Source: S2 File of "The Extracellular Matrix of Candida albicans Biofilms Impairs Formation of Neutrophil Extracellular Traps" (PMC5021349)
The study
The authors put human neutrophils together with the fungus Candida albicans, grown either as a biofilm (an adherent community encased in extracellular matrix) or as planktonic (free, non-biofilm) cells, and compare how the neutrophils respond.

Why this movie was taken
It is the planktonic counterpart of a similar time lapse made with biofilms. Neutrophils purified from the blood of healthy donors were stained beforehand with Calcein AM (green fluorescence) and added to planktonic C. albicans. The fungus carries no stated fluorescent label and is seen in bright field (grey). The strain is not stated for this movie; the study's wild type is SC5314. According to the methods, planktonic cells were imaged in glass-bottom dishes at 37°C, with settings similar to the biofilm movies (10x objective, inverted microscope). Single panel, bright field and green overlaid; one image every 60 s, played at 5 frames per second. The printed clock runs from 0 to 85 min (the caption says 90 min). No scale bar is visible.

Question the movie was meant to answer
How do neutrophils behave, in movement, shape and contact with the fungus, when they meet planktonic C. albicans?

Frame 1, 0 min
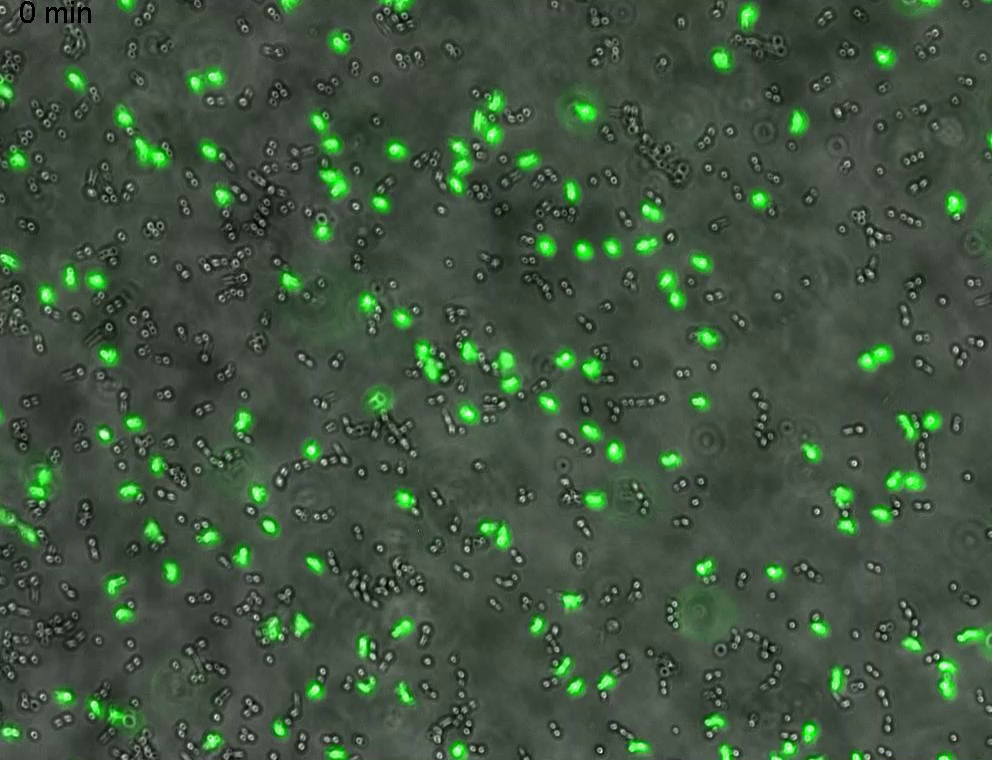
Human neutrophils have just been put among planktonic *Candida albicans*, with no biofilm matrix between hunter and prey. The neutrophils carry calcein, which their own esterases release from Calcein AM and an intact membrane retains, so each bright body is a living, unruptured cell; sudden loss of signal would suggest lysis or NET release. The unlabelled fungus is visible by refraction: mostly single yeasts, budded pairs, short chains and small clumps, with no long hyphae, so most targets are small enough to engulf.

In other work, neutrophils crawl by polarising actin toward attractants, bind fungal wall glucans through receptors such as CR3, and ingest yeasts into phagosomes for oxidative and granule killing. Targets too large to swallow tend to provoke NETs instead. The movie tests which behaviour free fungus elicits.

At the start, the neutrophils are scattered and outnumbered by yeasts. Many are compact and rounded, but others are elongated or irregular, suggesting that some have already begun to adhere and polarise. Several touch yeasts, and one slightly defocused cell above a fungal clump shows dark, yeast-sized inclusions, perhaps early uptake, although overlap could look the same. A few hazy cells are probably still settling. Movement cannot be judged from one frame.

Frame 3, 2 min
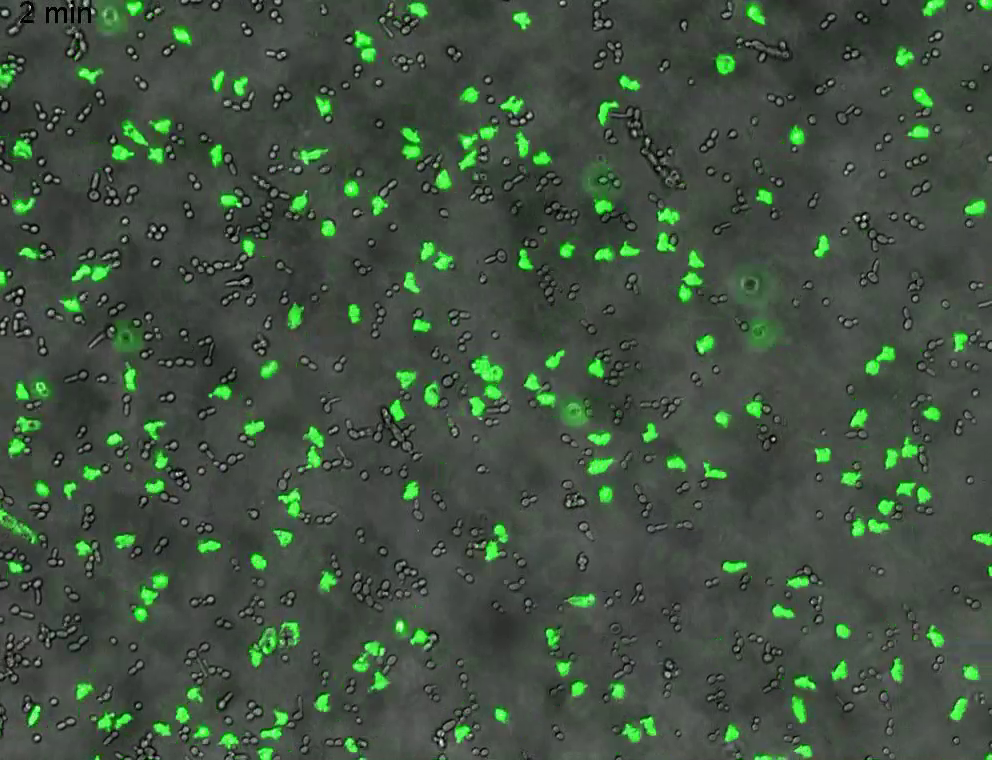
The neutrophils are spreading on the dish and beginning to crawl, the adhesion and actin-driven polarisation expected once they settle. Many compact bodies have become angular or elongated, with lobes and short, thin projections. Refocusing after the first image exaggerates this, but shapes keep changing over the second minute and cells shift by about a body length or less against nearly stationary yeasts, so they are moving themselves rather than drifting. Directions vary between neighbours, suggesting local searching rather than a shared gradient. A few hazy, round cells are probably still sinking.

Contacts are forming too: one neutrophil has stretched into a curve against the end of a fungal clump. Two neighbouring neutrophils keep dark, yeast-sized gaps in their calcein through both minutes, consistent with phagosomes, since calcein fills cytosol but not ingested fungus; yeasts lying over or under them remain possible. Bright calcein in nearly all cells gives no sign of widespread lysis.

Sharper focus also corrects my first note: some fungi carry short elongated outgrowths, and a few clumps contain filament-like cells.

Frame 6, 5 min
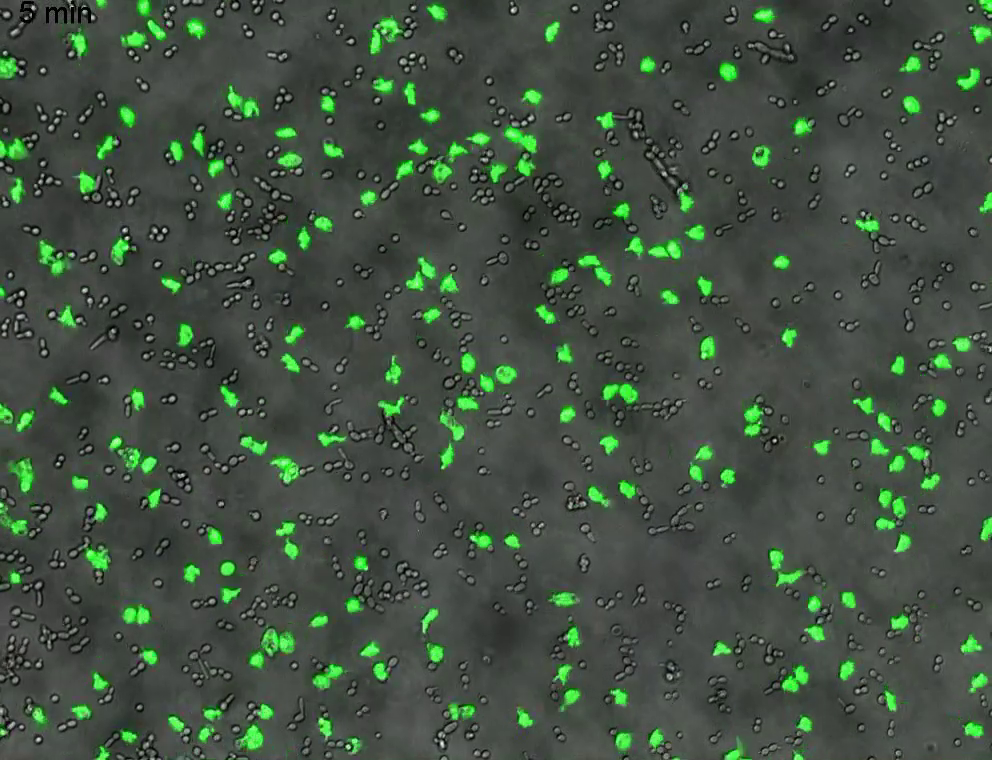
The neutrophils are now patrolling actively, and some are stopping where they touch fungus. The typical cell shifts by at least half a cell width each minute and some by a full one, repeatedly changing outline and putting out short protrusions, which fits actin-driven crawling. Neighbours still take different directions, and the small groups that form are not a field-wide swarm. The hazy cells present earlier are gone from view, so most have probably settled.

Contact changes this behaviour. The neutrophil at the end of the long fungal clump has held its place while changing shape, and another stays beside a filament-containing clump, then stretches lobes across its tip, suggesting adhesion to targets too large to engulf quickly.

The pair with dark gaps has barely moved, and the gaps persist, though less clearly in one cell. Other neutrophils now show similar rounded gaps. Persistence favours yeast-filled phagosomes over chance overlap, without excluding it. Calcein retention remains widespread, so there is no clear sign of lysis.

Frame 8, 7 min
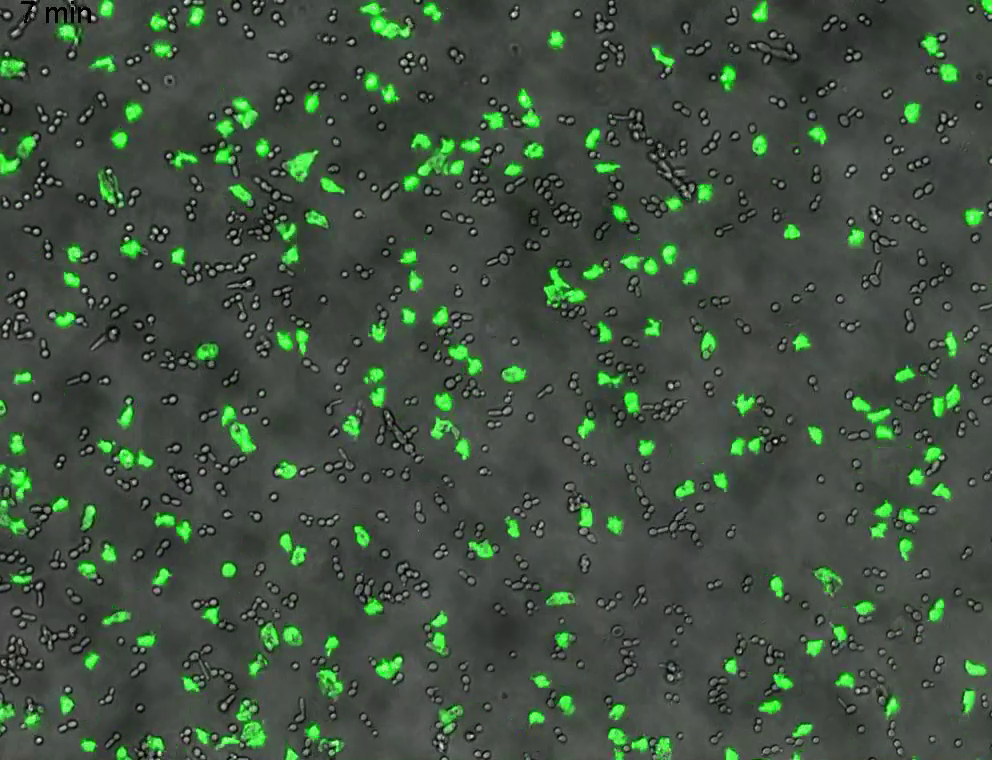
The neutrophils are moving from brief contact to wrapping fungus, probably the start of phagocytosis of the smaller targets. More of them now carry rounded gaps in their calcein. Several of these have widened where they met yeasts, including one stretched into a narrow ring around a dark centre and another spread into a broad triangle. In other work, fungal glucans and any serum opsonins engage CR3 and Fc receptors, driving actin-rich membrane around the prey. Overlap could still mimic uptake.

In the middle of the field, neighbouring neutrophils have come together over one yeast clump, which shows through as gaps. Another group surrounds a spread, dimmer cell; its weaker calcein may reflect thinning rather than leakage. Such gatherings could involve local signals or chance.

Attachment to larger targets is less stable than I suggested: the neutrophil on the filament-containing clump has left its tip, although two cells flank the long clump's end. One smooth, round neutrophil has stayed put, so activation is uneven.

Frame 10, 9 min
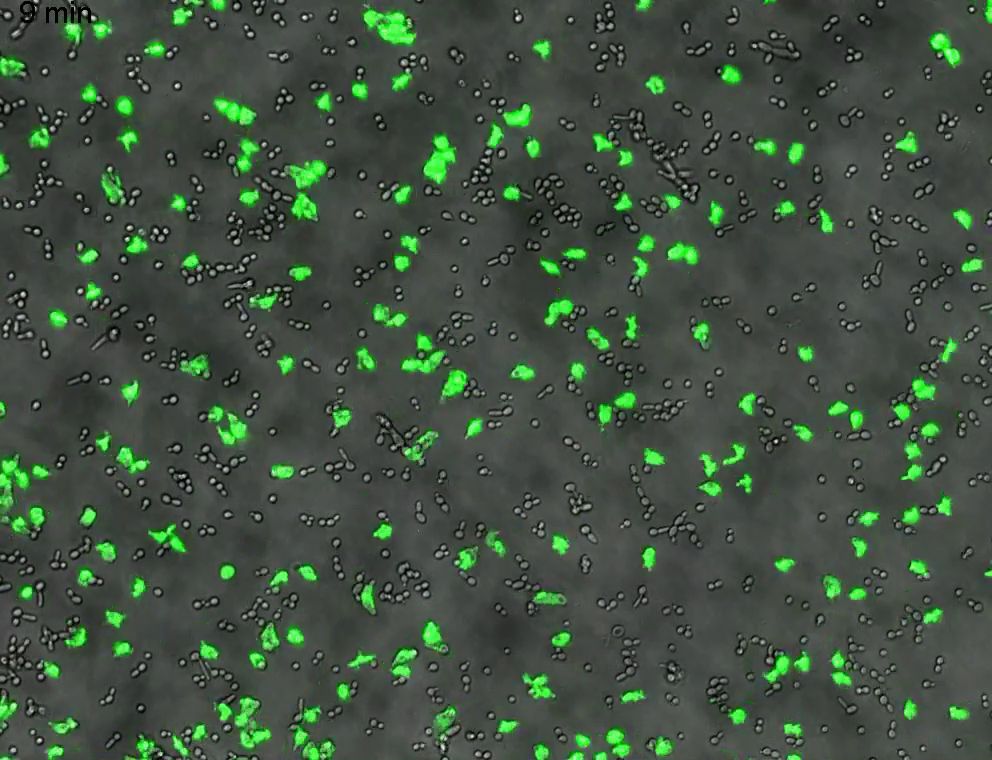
The neutrophils are combining probable uptake with continued roaming: they carry fungus rather than stopping once they have caught it. The ring-shaped cell has kept its dark gaps while crawling to the lower end of the filament-containing clump, where it now stretches out; gaps that travel with a cell are hard to explain by chance overlap and favour internalised yeasts. Nearby, another neutrophil spread into a lacy sheet over a few yeasts at 8 min, then contracted into a compact, gapped body with few yeasts left beside it, consistent with rapid phagocytic-cup closure, although only fungal tracking would confirm ingestion.

Groups remain fluid. Cells around the dim, spread neutrophil have packed into a bright cluster, supporting thinning rather than calcein leakage, and the group at the top edge has enlarged. The gathering over the mid-field yeast clump has shrunk instead, so clustering is local and probably short-lived, not a sustained swarm. The smooth, round neutrophil still has not moved, and there is no evident widespread lysis.

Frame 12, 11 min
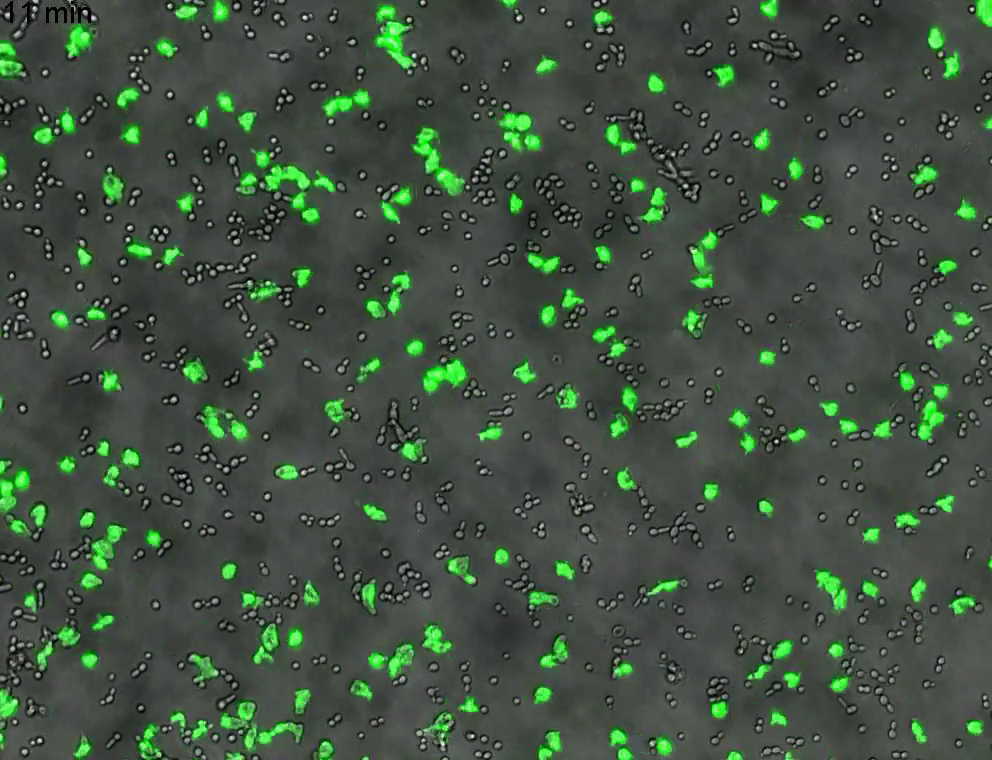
The neutrophils are now exerting force on fungus as well as enclosing it. The cell stretched along the lower end of the filament-containing clump has contracted into a compact body, and over the same two minutes the clump has pivoted while neighbouring yeasts barely moved. This fits receptor-anchored membrane being hauled in by actomyosin, though the clump is too large for that one cell to swallow quickly. Smaller targets still appear to be taken up: two cells near mid-field now show clear rounded gaps, and one near the bottom edge has thinned into a dim, lacy sheet over several yeasts. The dimness is probably spreading, but leakage needs watching.

Groups keep rearranging. The packed cluster has drawn out into a chain whose lower member spreads beside a yeast clump, and the top-edge group has also elongated, while the mid-field cells have regrouped. Most neutrophils still roam in differing directions. The smooth, round cell remains unmoved.

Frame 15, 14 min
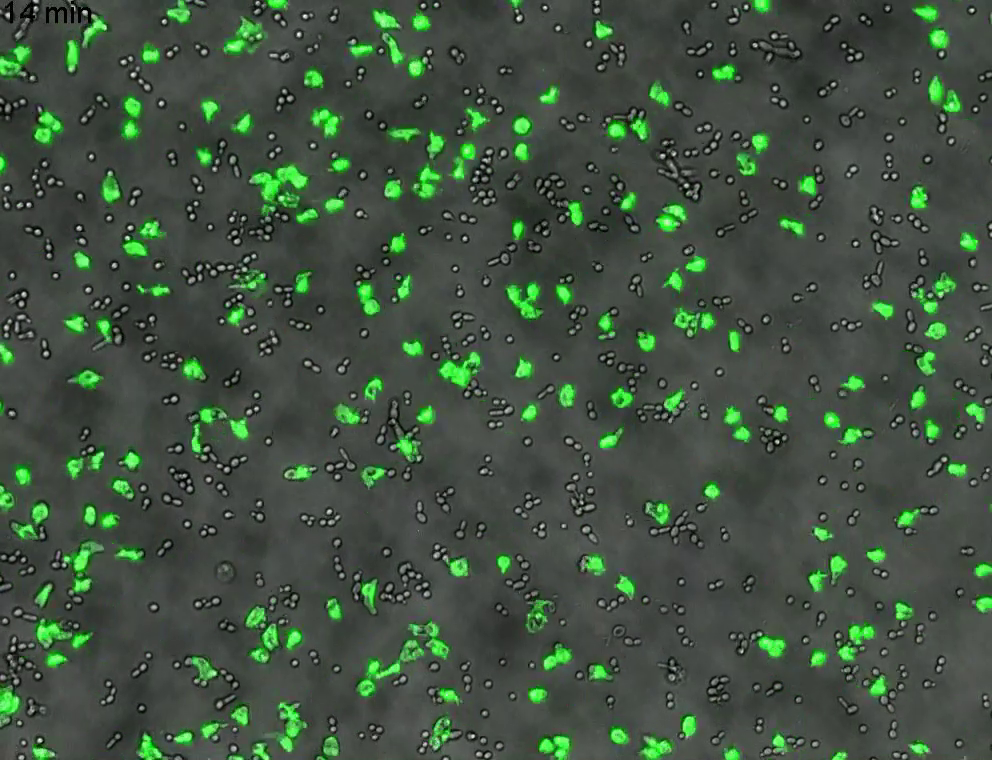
The neutrophils continue to roam and probably engulf yeast, but one has now abruptly lost its calcein. This smooth, round, stationary cell in the lower left was bright, then looked smaller and dimmer by 13 min. By 14 min only a faint, round unlabelled ghost remained in its place. That speed suggests membrane rupture and escape of cytosol rather than bleaching or crawling away. It carried no visible yeast, so a cell already damaged or dying is as plausible as lysis provoked by fungus, and nothing here shows a NET.

Elsewhere calcein is retained: the lacy cell at the bottom edge keeps its signal and gaps, favouring thinning over leakage, and another neutrophil above it has spread into a similar gapped sheet over yeasts. The chain beside the yeast clump has broken up; its lower member thinned, then became compact again with gaps, consistent with further uptake. The four-cell group nearby has also dispersed, while one neutrophil still grips the filament-containing clump.

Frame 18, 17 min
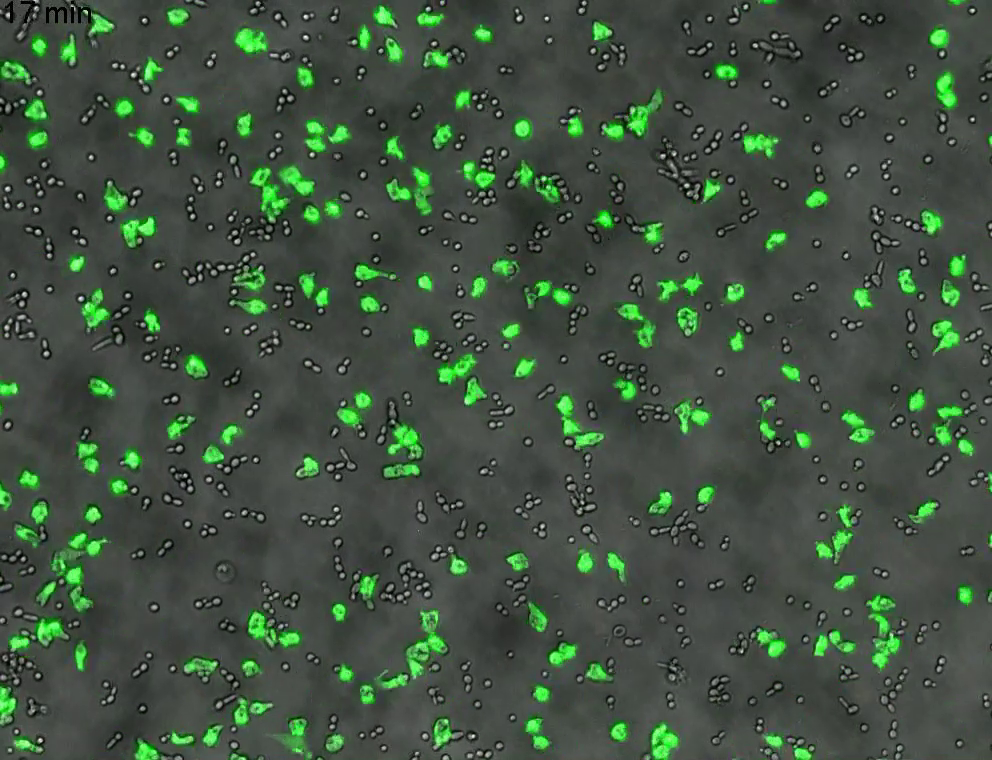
The neutrophils are taking on more fungus per cell while beginning to slow. Their typical step falls from about half a cell width per minute at 5-10 min to about a quarter by 17 min, as more of them hold prey. In the upper middle, one crawls onto the edge of a yeast clump by 15 min, then flattens over it. By 17 min yeast-sized gaps fill its calcein, though several yeasts remain uncovered along its margin, and a second cell has arrived nearby. Another mid-field neutrophil keeps several rounded gaps from 15 to 17 min in an enlarged body, so it has probably engulfed multiple yeasts, their phagosomes displacing labelled cytosol.

Another neutrophil joins the one gripping the filament-containing clump. A third, nearby, has stiffened into a box-like shape with gaps in a row, probably moulded around a short chain of fungi. One crawler trails a thin tail after parting from a neighbour, perhaps because its rear adhesion released slowly.

The lacy cell above the bottom edge has become compact and bright again, supporting thinning over leakage. The lysed cell's ghost is unchanged, and no further abrupt calcein loss is evident.

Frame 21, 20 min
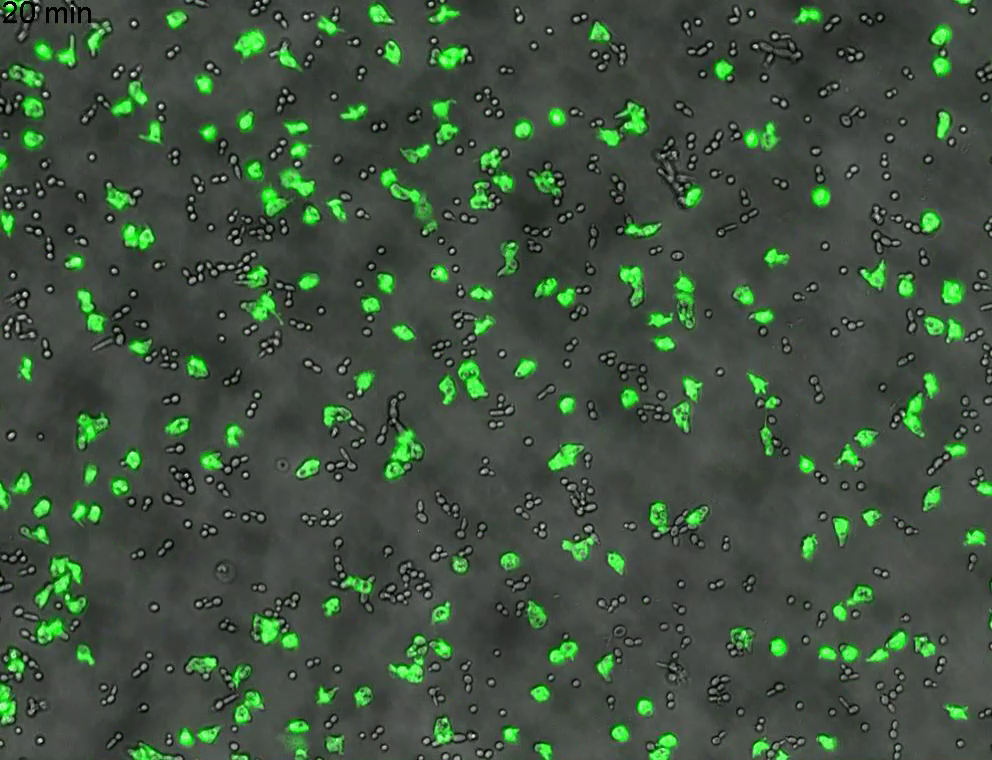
The neutrophils are clearing small yeast targets, while larger clumps are gripped but not removed. At a second upper-middle clump, beside the one covered earlier, two neutrophils sit against the yeasts from 16 to 18 min with about ten still visible. At 19 min one stretches over the lower yeasts and shows gaps, and by 20 min gapped cells lie on the site with only a few yeasts uncovered, so they have probably shared the uptake. At mid-field, one neutrophil extended a thin rim around a single yeast at 19 min. A minute later a rounded gap lies within the bright body there, as expected if a phagocytic cup had closed.

By contrast, the long clump persists with a neutrophil holding its lower end. At the filament-containing clump, the box-like cell has rounded up against its neighbours, so its stiff shape was temporary. The trailing tail retracted by 18 min, supporting slow rear release.

A few cells stay dim and hazy, notably one near the bottom edge and one among stretched neighbours in the upper middle. Thinning or partial leakage could explain this; neither cell shows the abrupt calcein loss seen earlier.

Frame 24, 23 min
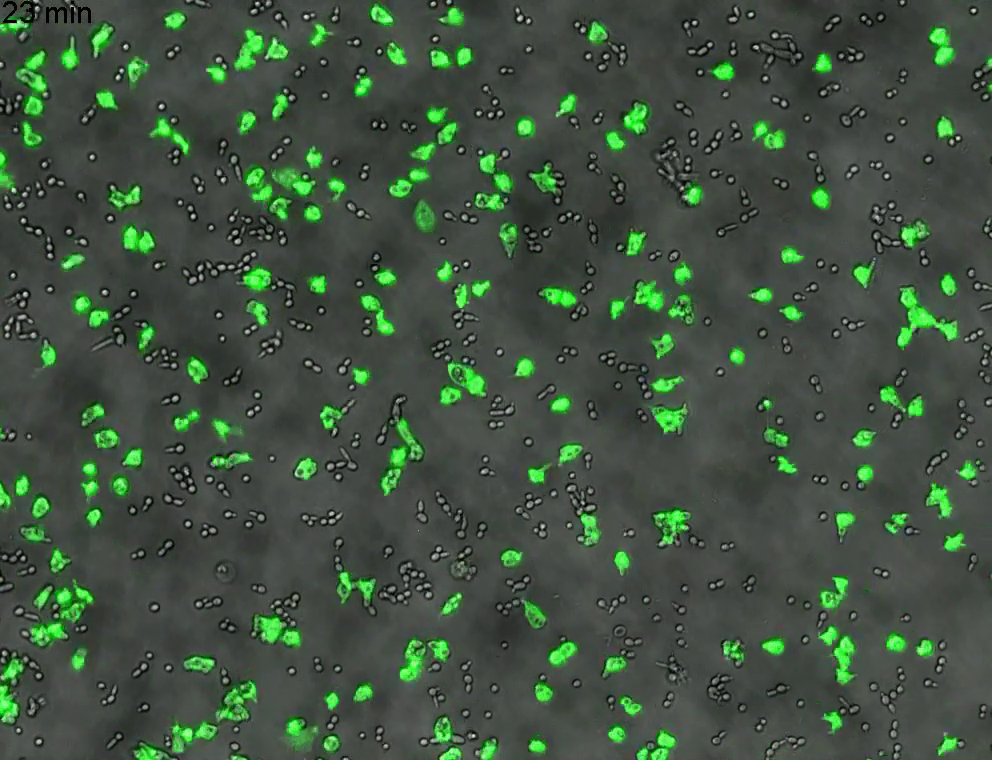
The neutrophils are still gathering on and covering small fungal groups, but a second cell has now lost its calcein, and it spills what it held. Just below mid-field, a round, stationary neutrophil with a dark inclusion dims by 22 min, as a yeast appears at its edge, and by 23 min more fungi lie beside a swollen, granular, nearly unlabelled body. Fungi that were not visible outside it at 21 min must have been inside or wrapped tightly, so the gap was probably ingested prey. Membrane rupture fits. Fungus-triggered lysis is possible, though unproven, and no NET is resolved.

Toward the right edge, several roaming cells meet at a short yeast chain, show gaps over it at 22 min, and merge into a group that hides it a minute later. Two neutrophils flanking a yeast rosette similarly bridge and cover much of it. Uptake is probable, but covering alone would look the same.

At the filament-containing clump, a neutrophil has drawn out along a filament, as expected for adhesion to prey too long to swallow. Another stays tethered by a thin strand to a shrinking bright body, perhaps a trailing fragment still stuck down. The dim upper-middle cell is now a broad gapped oval, dim because its calcein is spread over a larger area or partly lost.

